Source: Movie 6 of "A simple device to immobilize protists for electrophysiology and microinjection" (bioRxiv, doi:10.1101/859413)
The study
The authors built a Plexiglas device in which bath fluid is drawn down through a stretched transparent polycarbonate filter (pore diameter 12 µm, smaller than the cells), to hold swimming Paramecium tetraurelia for recording or injection. The flow can be switched on and off.

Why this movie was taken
It is the microinjection demonstration. A glass pipette (estimated outer tip diameter 0.7-0.9 µm) holds 60 µM Alexa Fluor-594, a red fluorescent dye, with 20 mM KCl; the stated injection pulse is 300 mbar for 100 ms. The dye was chosen because the cells have their own green autofluorescence. Imaging is from above on an upright microscope, with transmitted light (DIC on the 40x objective) and, for fluorescence, a Cy3 filter. The first frame is a single greyscale panel without labels; the last is a credits card. Which parts are fluorescence, the objective, scale, frame interval and playback speed are not stated. Many frames are repeats, so file timing may not be real time.

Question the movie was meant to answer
What happens to the cell, and where is the dye signal, over the course of the microinjection procedure?

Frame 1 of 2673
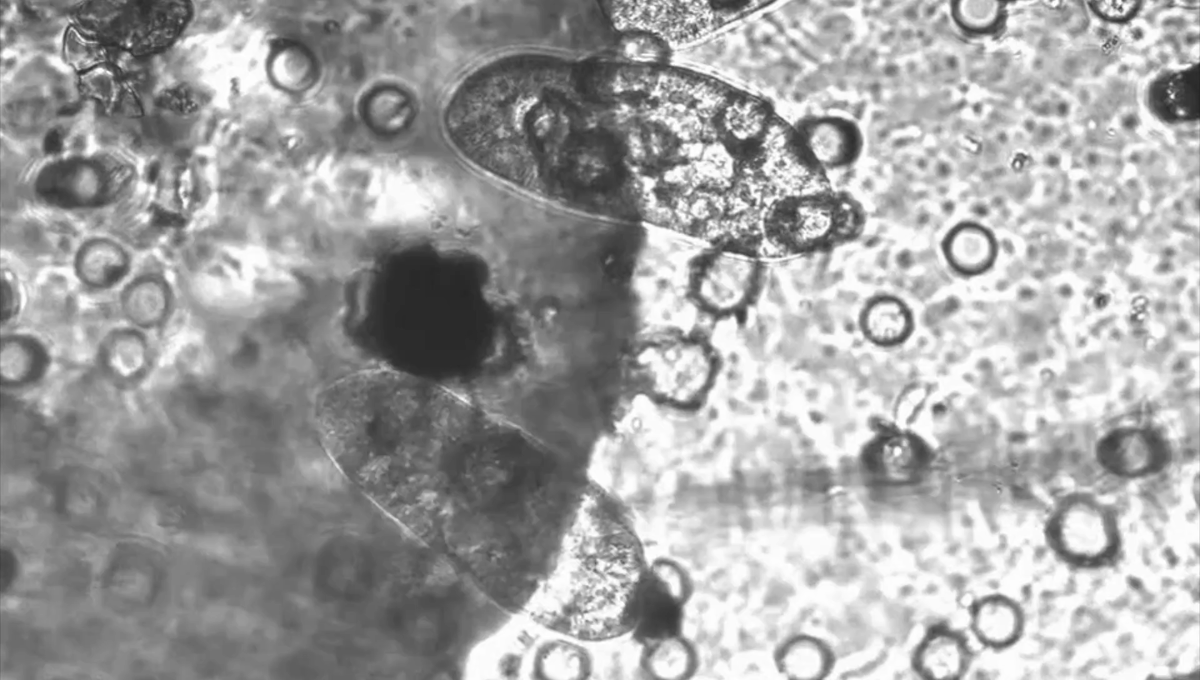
Each *Paramecium* is a single large cell built to swim. Its stiff pellicle (plasma membrane, alveolar sacs and cytoskeleton) carries thousands of beating cilia, and membrane voltage and calcium entry set the direction and vigour of their beat. Inside, cyclosis, the streaming of the cytoplasm, normally circulates food vacuoles around the cell, while contractile vacuoles expel excess water. Here the downward flow opposes swimming by drawing cells against the filter, whose pores, the many ring profiles, are too narrow to let them through. The injection will test whether a held cell can be pierced, take up a small pressure-driven volume and keep the dye inside its membrane. Alexa Fluor-594 is small and water-soluble, so it should diffuse through the cytoplasm if the tip is truly inside.

At this point two nearly complete cells and part of a third lie on the filter, apparently intact, with smooth, continuous outlines and granular cytoplasm. Rounded bodies inside the upper cell are probably food vacuoles, though some may be pores seen through it. The dark edge crosses both cells and background, so it is shading rather than cell structure. No dye is evident in what looks like transmitted light, and no penetration is visible; the faint streak beside the lower cell may be an out-of-focus pipette. One still cannot show ciliary beating or streaming.

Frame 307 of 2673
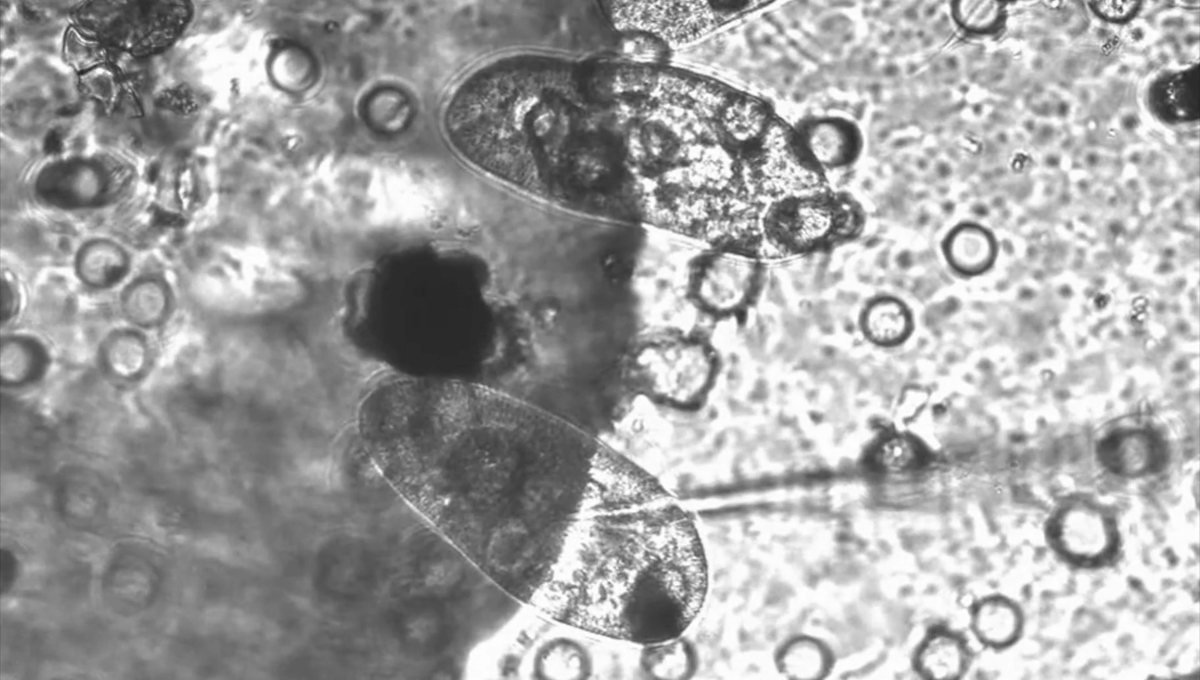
The lower *Paramecium* is now under the injection pipette, whose sharply focused tip crosses its edge and ends over the cytoplasm; this confirms the earlier faint streak as the pipette. As the tip came down to it, this cell slid most of a pore's width toward the pipette, over the dark debris near one end, then stayed put. The upper cell did not move, so this was not a stage shift. A simple forward push would have driven the cell the other way, so the pipette catching the pellicle, a burst of swimming or a change in flow fit better.

Overlap seen from above does not prove penetration: the tip may be inside, or pressing on the pellicle. The outline remains smooth, with no visible leak, blebbing or mass trichocyst discharge, a common response to injury; fine striations along the margin fit docked trichocysts or cilia. The large dark, granular profile at mid-cell stayed on the filter while the cell slid over it, so it is a pore beneath the cell. A paler ring beyond the tip is different: it came into view after the slide and has drifted several micrometres relative to the filter, so it is an internal body, probably a food vacuole. Dye delivery cannot be judged in this transmitted-light view.

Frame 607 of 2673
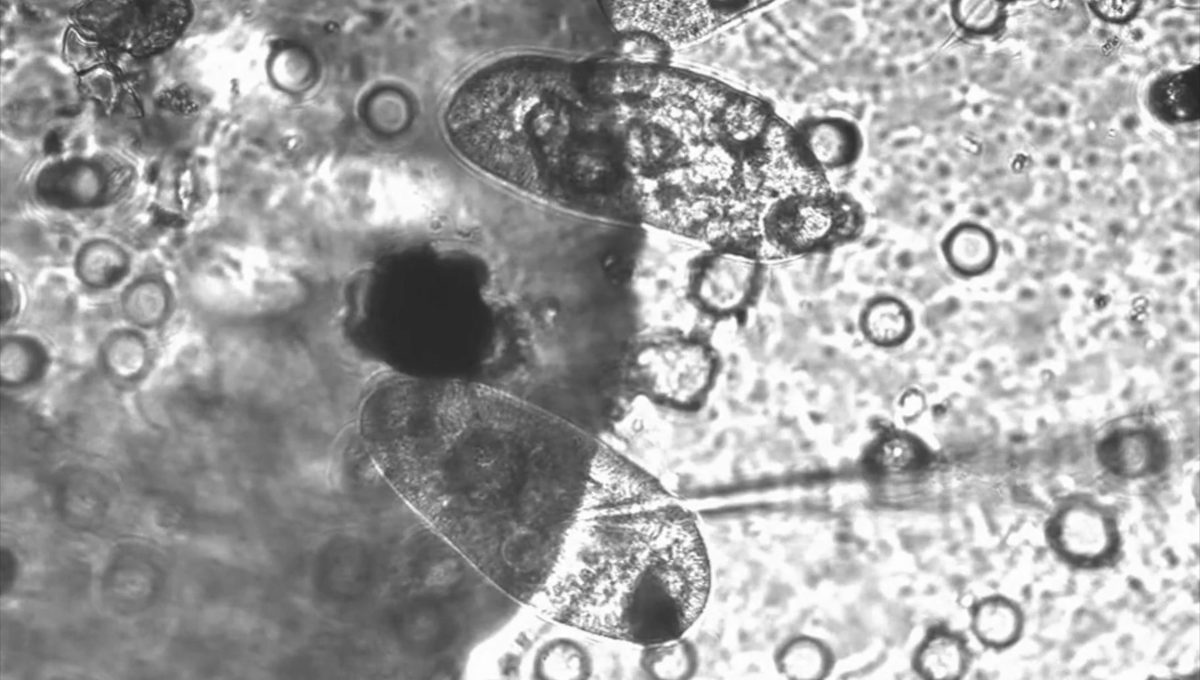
The impaled-looking *Paramecium* stays pinned between filter and pipette, with its outline and the tip's position essentially unchanged. Its interior is less static: the ring-shaped body beyond the tip, about 10 µm across if the pores are 12 µm, drifts slowly and steadily by about 3 µm, and granules around the tip take up different arrangements while the pellicle stays put. The cytoplasm is therefore still fluid, and the one-way drift points to slow streaming rather than thermal jiggling alone. Such mobility would help disperse any dye delivered here.

This body keeps nearly the same size, without collapse and refilling, and contractile vacuoles are normally anchored at fixed cortical sites. A food vacuole carried by the cytoplasm is the better reading. The larger dark profile at mid-cell does not move because it is a filter pore seen through the cell.

The cell shows no swelling, bleb, leak or mass trichocyst discharge. That fits either a well-sealed puncture or a tip merely pressing on the pellicle. A small injection might not visibly change its volume, so only fluorescence can tell whether dye has entered.

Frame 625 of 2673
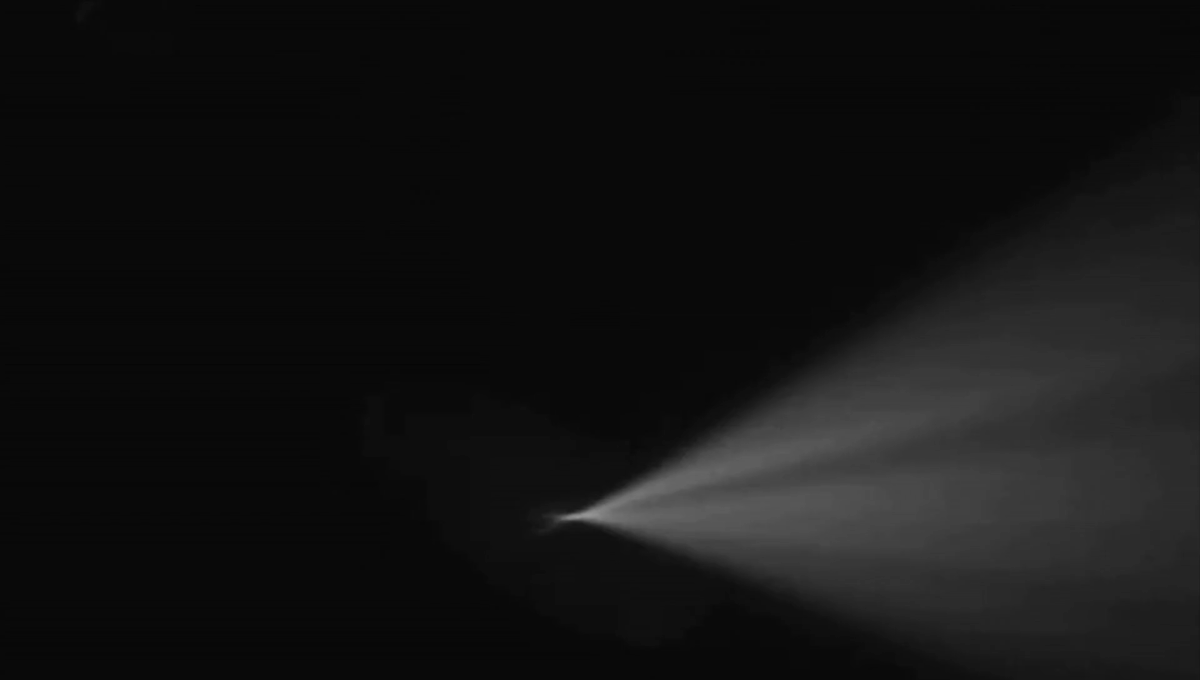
Nearly all the Alexa Fluor-594 is still inside the pipette, so this looks like the state before the main injection, or at least before much dye has been delivered. In this fluorescence view, the signal narrows to a sharp point at the tip, over mid-cell. The broad fan behind it is the dye-filled shank rising out of focus, not dye escaping into the bath.

The pipetted *Paramecium* appears only as a very faint silhouette in its earlier position, so it has probably stayed pinned. The upper cell shows no comparable glow. Autofluorescence alone would probably show in both cells, so a little dye may have leaked into the lower one, which would favour penetration; light scattered from the pipette could also produce it. The tiny wisp ahead of the tip might be early outflow or the tip's own glow. With no bright cytoplasmic filling yet, penetration remains unproven.

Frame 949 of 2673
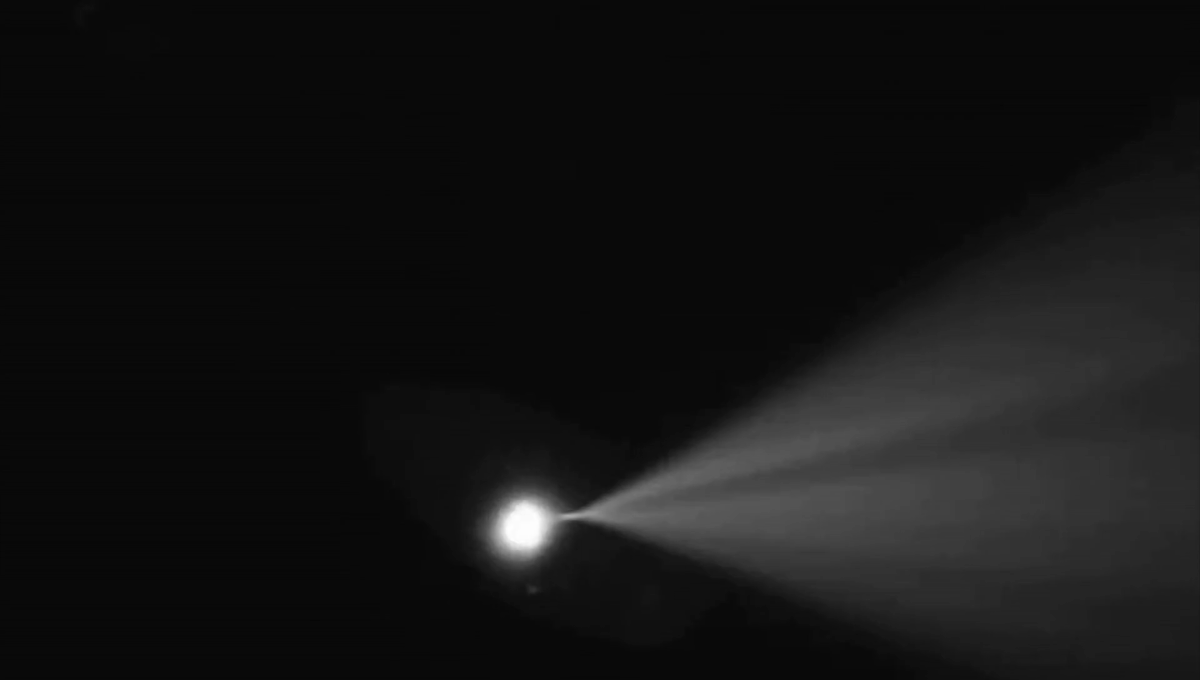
The pipette has now expelled a compact bolus of Alexa Fluor-594 just ahead of its tip, within the pinned *Paramecium*'s silhouette. The signal at the tip stayed nearly steady through most of the interval, then this bright ball appeared and swelled within a few frames late on, as expected for a brief pressure pulse rather than slow leakage. Before that, the cell's faint glow crept up only slightly, by about a tenth, while the pipette did not brighten. The upper cell shows almost none, so autofluorescence is a poor explanation; a trace of dye leaking from the tip or light scattered from the pipette fits better.

The ball has no visible plume downstream or outside the cell. Dye freed into the flowing bath would probably disperse quickly, so this favours delivery inside the cell, though a view from above cannot exclude a pocket under a dented pellicle. Most of the cell remains dim: either the pulse has only just ended, before this small dye could diffuse, or a membrane-bound space is holding it; the ball overlaps where the drifting vacuole was last seen. Saturation may enlarge the apparent bolus. The silhouette keeps its position and shape, with no obvious rupture; whether the dye spreads to the cell's edge and stops there is the next test.

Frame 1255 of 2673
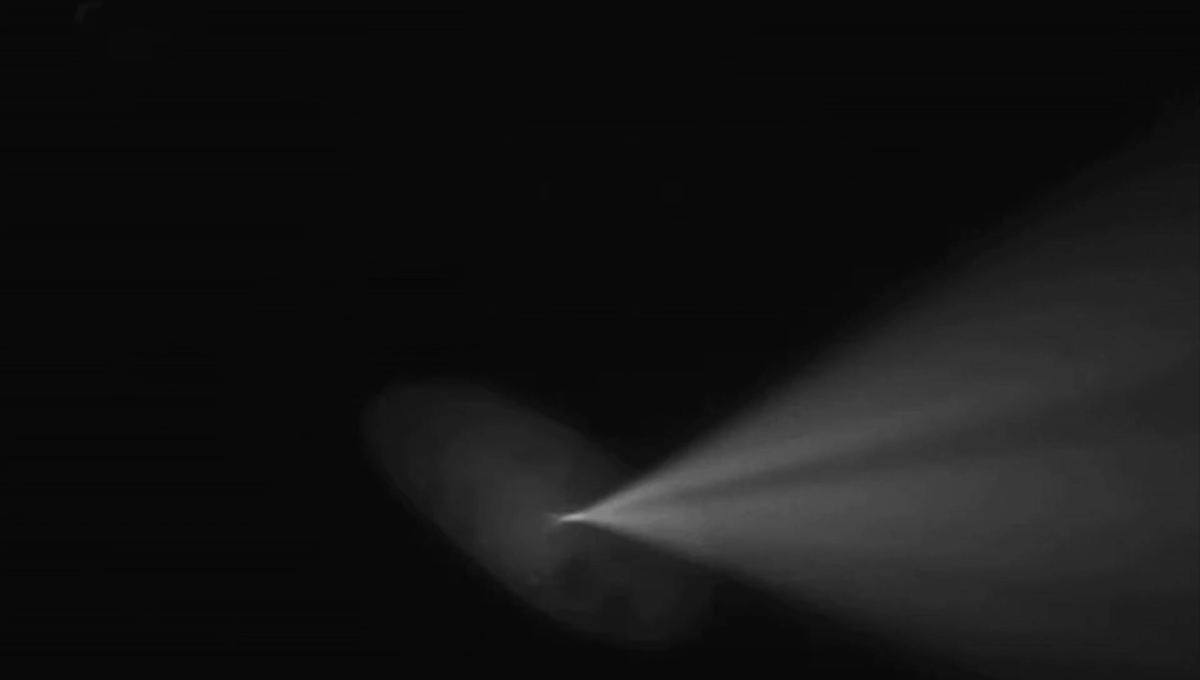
The injected Alexa Fluor-594 has spread through the *Paramecium*'s cytoplasm and stops at the cell's outline. This shows that the tip was truly inside, so the pocket under the pellicle and the membrane-bound space I left open are now unlikely. The bolus broke up first into a broad glow around the tip, which faded more slowly as both ends of the cell brightened, as expected for a small dye diffusing down its gradient; residual cyclosis may help, but no circulating stream is evident.

Filling was about equally fast in the two halves: at the same distance from the injection site, each approached its own later brightness at about the same time. The pipette-side half nevertheless looks dimmer beyond a sharp boundary beside the tip. That boundary follows the background shading edge seen in transmitted light, so material beneath the cell probably changes how much light is collected, rather than an organelle blocking the dye. Within this half, dark rounded patches do exclude dye. The clearest matches the size of the vacuole seen earlier near the tip and lies further along its drift, so it is probably that food vacuole, displaced by streaming or by the pulse.

With no plume and an unchanged outline, the membrane seems sealed around the pipette. Whether it reseals after withdrawal remains untested.

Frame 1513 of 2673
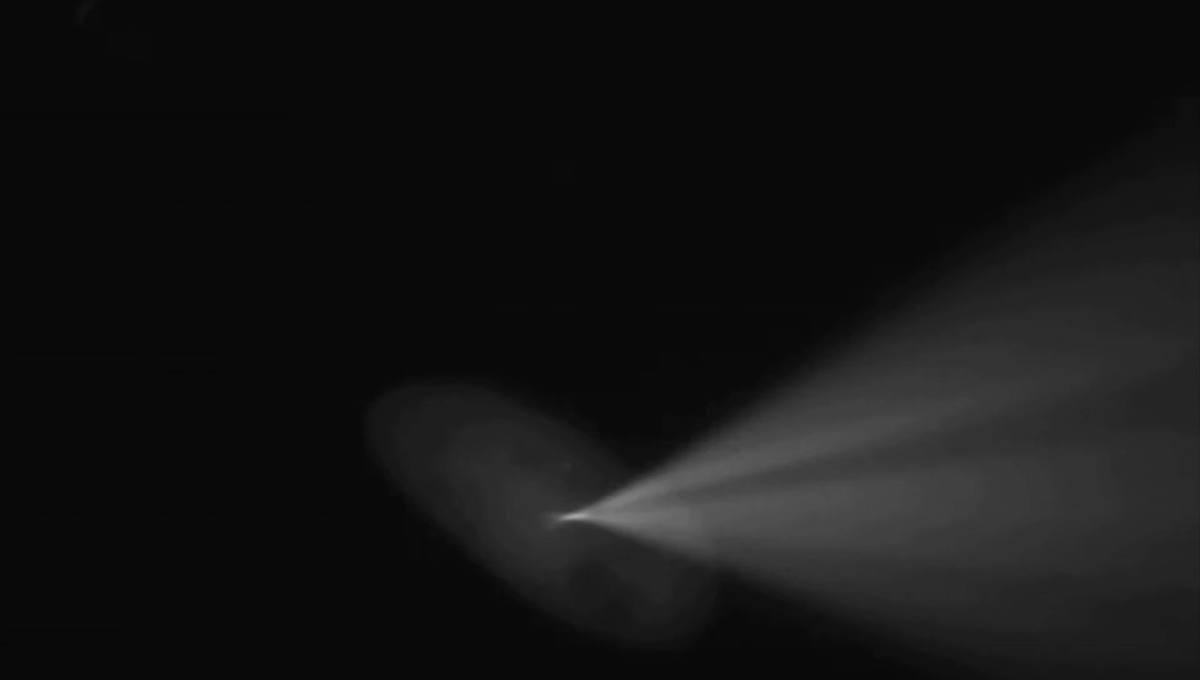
The *Paramecium*'s cytoplasm is approaching an even concentration of Alexa Fluor-594. The region around the tip loses a little of its excess while both ends of the cell brighten gradually. No second bolus appears, and the whole cell's glow drops by only about 2%, so this is the first pulse being redistributed, with no sign of net dye coming from the tip. The glow still ends at the same cell outline with no plume, so any loss through the puncture must be small. The remaining step in brightness beside the tip still follows the background shading, so it need not mean uneven dye.

Two dark rounded patches remain in the pipette-side half. One drifts steadily, by about 4 µm, toward that end of the cell, while the other hardly moves, so they now look more like one larger oval, though fusion cannot be claimed. This continues the direction of the vacuole's earlier drift and fits slow transport through fluid cytoplasm. Molecules this small generally pass through nuclear pores, so lasting exclusion favours membrane-bound food vacuoles over the macronucleus. No clear fill-and-empty cycle identifies a contractile vacuole. The pipette remains in place, so resealing is still untested.

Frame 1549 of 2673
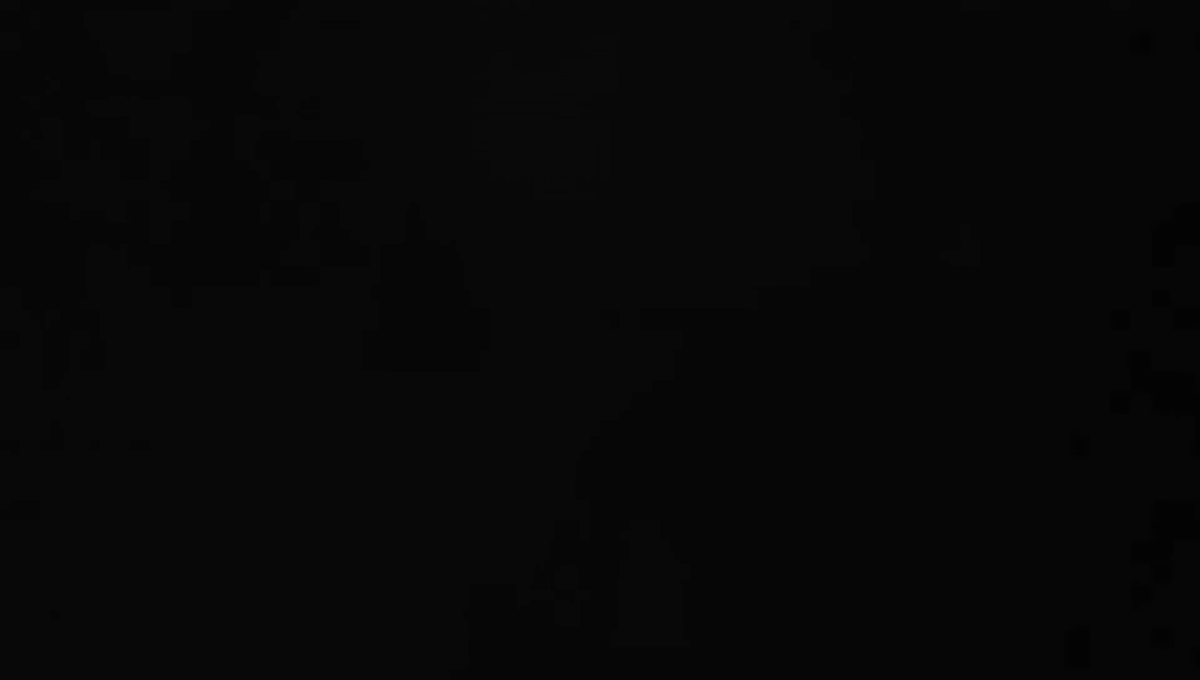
The *Paramecium*'s state cannot be read at this moment. The Alexa Fluor-594 signal in both cell and pipette vanishes together between neighbouring views and stays absent, so excitation or detection was almost certainly interrupted. A burst cell would lose dye into the flow but leave the pipette glowing, and bleaching or leakage would dim the cell gradually. The darkness therefore says nothing about dye loss, pipette withdrawal or death.

Just before the blackout, the cell still held its dye within an unchanged outline, the tip was in place, and the dark, probably vacuolar patches persisted in the pipette-side half. A small, faint body also appeared beyond the cell's far end, separated from it by dark bath. It was probably a passing autofluorescent particle or small organism; with no trail linking it to the cell, it is weak evidence for a leak. Retention and resealing after withdrawal remain to be tested.

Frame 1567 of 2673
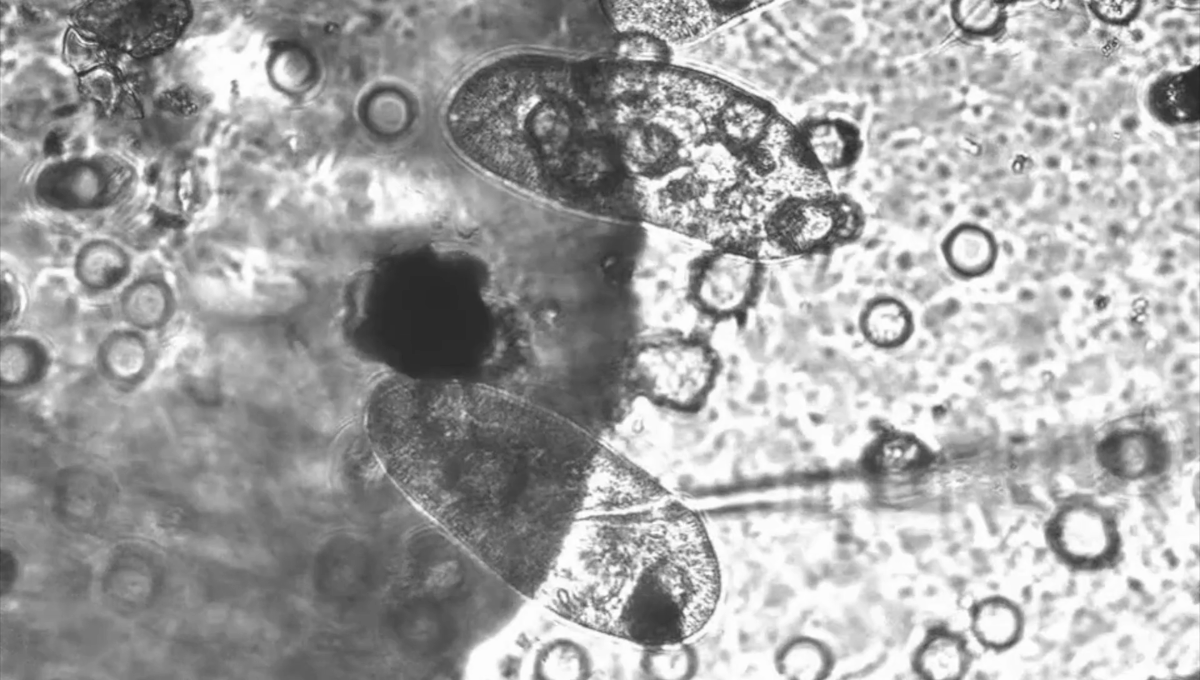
The injected *Paramecium* is structurally intact: its outline is smooth and continuous, its cytoplasm granular, with no bleb, obvious swelling or mass trichocyst discharge. The return of transmitted light, briefly overexposed, confirms that the blackout was a change of imaging mode. The pipette still crosses the margin and ends near mid-cell, so the pellicle has withstood both puncture and injection, but resealing is untested. The dye cannot be followed in this view, and stills do not show whether the cilia beat.

The interior has been rearranged since the last transmitted-light view. The rounded vacuole that lay just beyond the tip before the pulse is no longer recognisable there. That fits the dye-excluding body's later position further along the pipette-side half, although a change of depth could also hide it. The dense, dark body near that end is debris on the filter, which the cell slid over at the start, so it does not account for the dye-poor patches.

The background shading edge still crosses the cell right beside the tip, where the fluorescence step lay, supporting light from beneath the cell as the cause of that step.

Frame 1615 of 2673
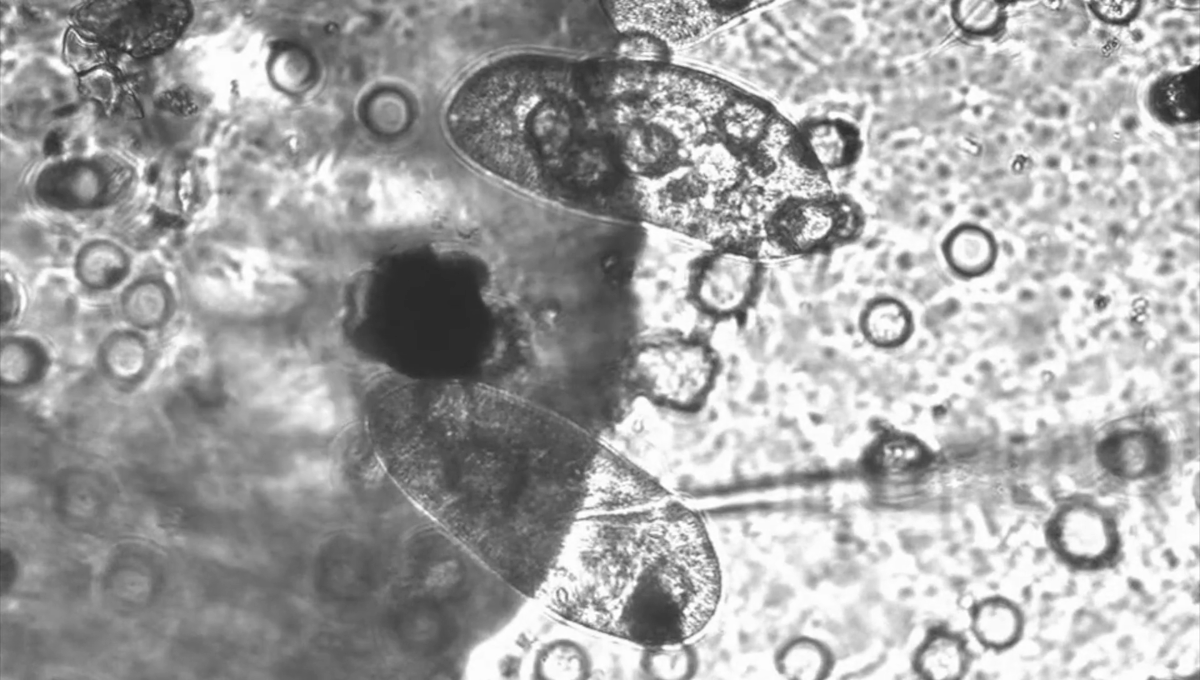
The injected *Paramecium* remains stable with the pipette still in it. Its outline, position and tip placement hold throughout, with no swelling, bleb or mass trichocyst discharge, so nothing suggests delayed injury from the pulse. The membrane around the glass is probably still sealed, but without fluorescence dye retention cannot be checked here.

The granules in the cytoplasm rearrange slightly, which fits a fluid interior without showing directed cyclosis; the dark debris beneath that end of the cell stays fixed with the filter. The uninjected upper cell is equally steady, so the downward flow is probably still holding both.

The main change lies outside the cells: a blurred bright patch develops late, beside the injected cell's far end. The cell's edge looks fainter there, probably through lost contrast rather than membrane damage. An out-of-focus swimmer or drifting material at another depth could cause it; this transmitted-light view gives no reason to read it as escaping dye. Withdrawal has not begun.

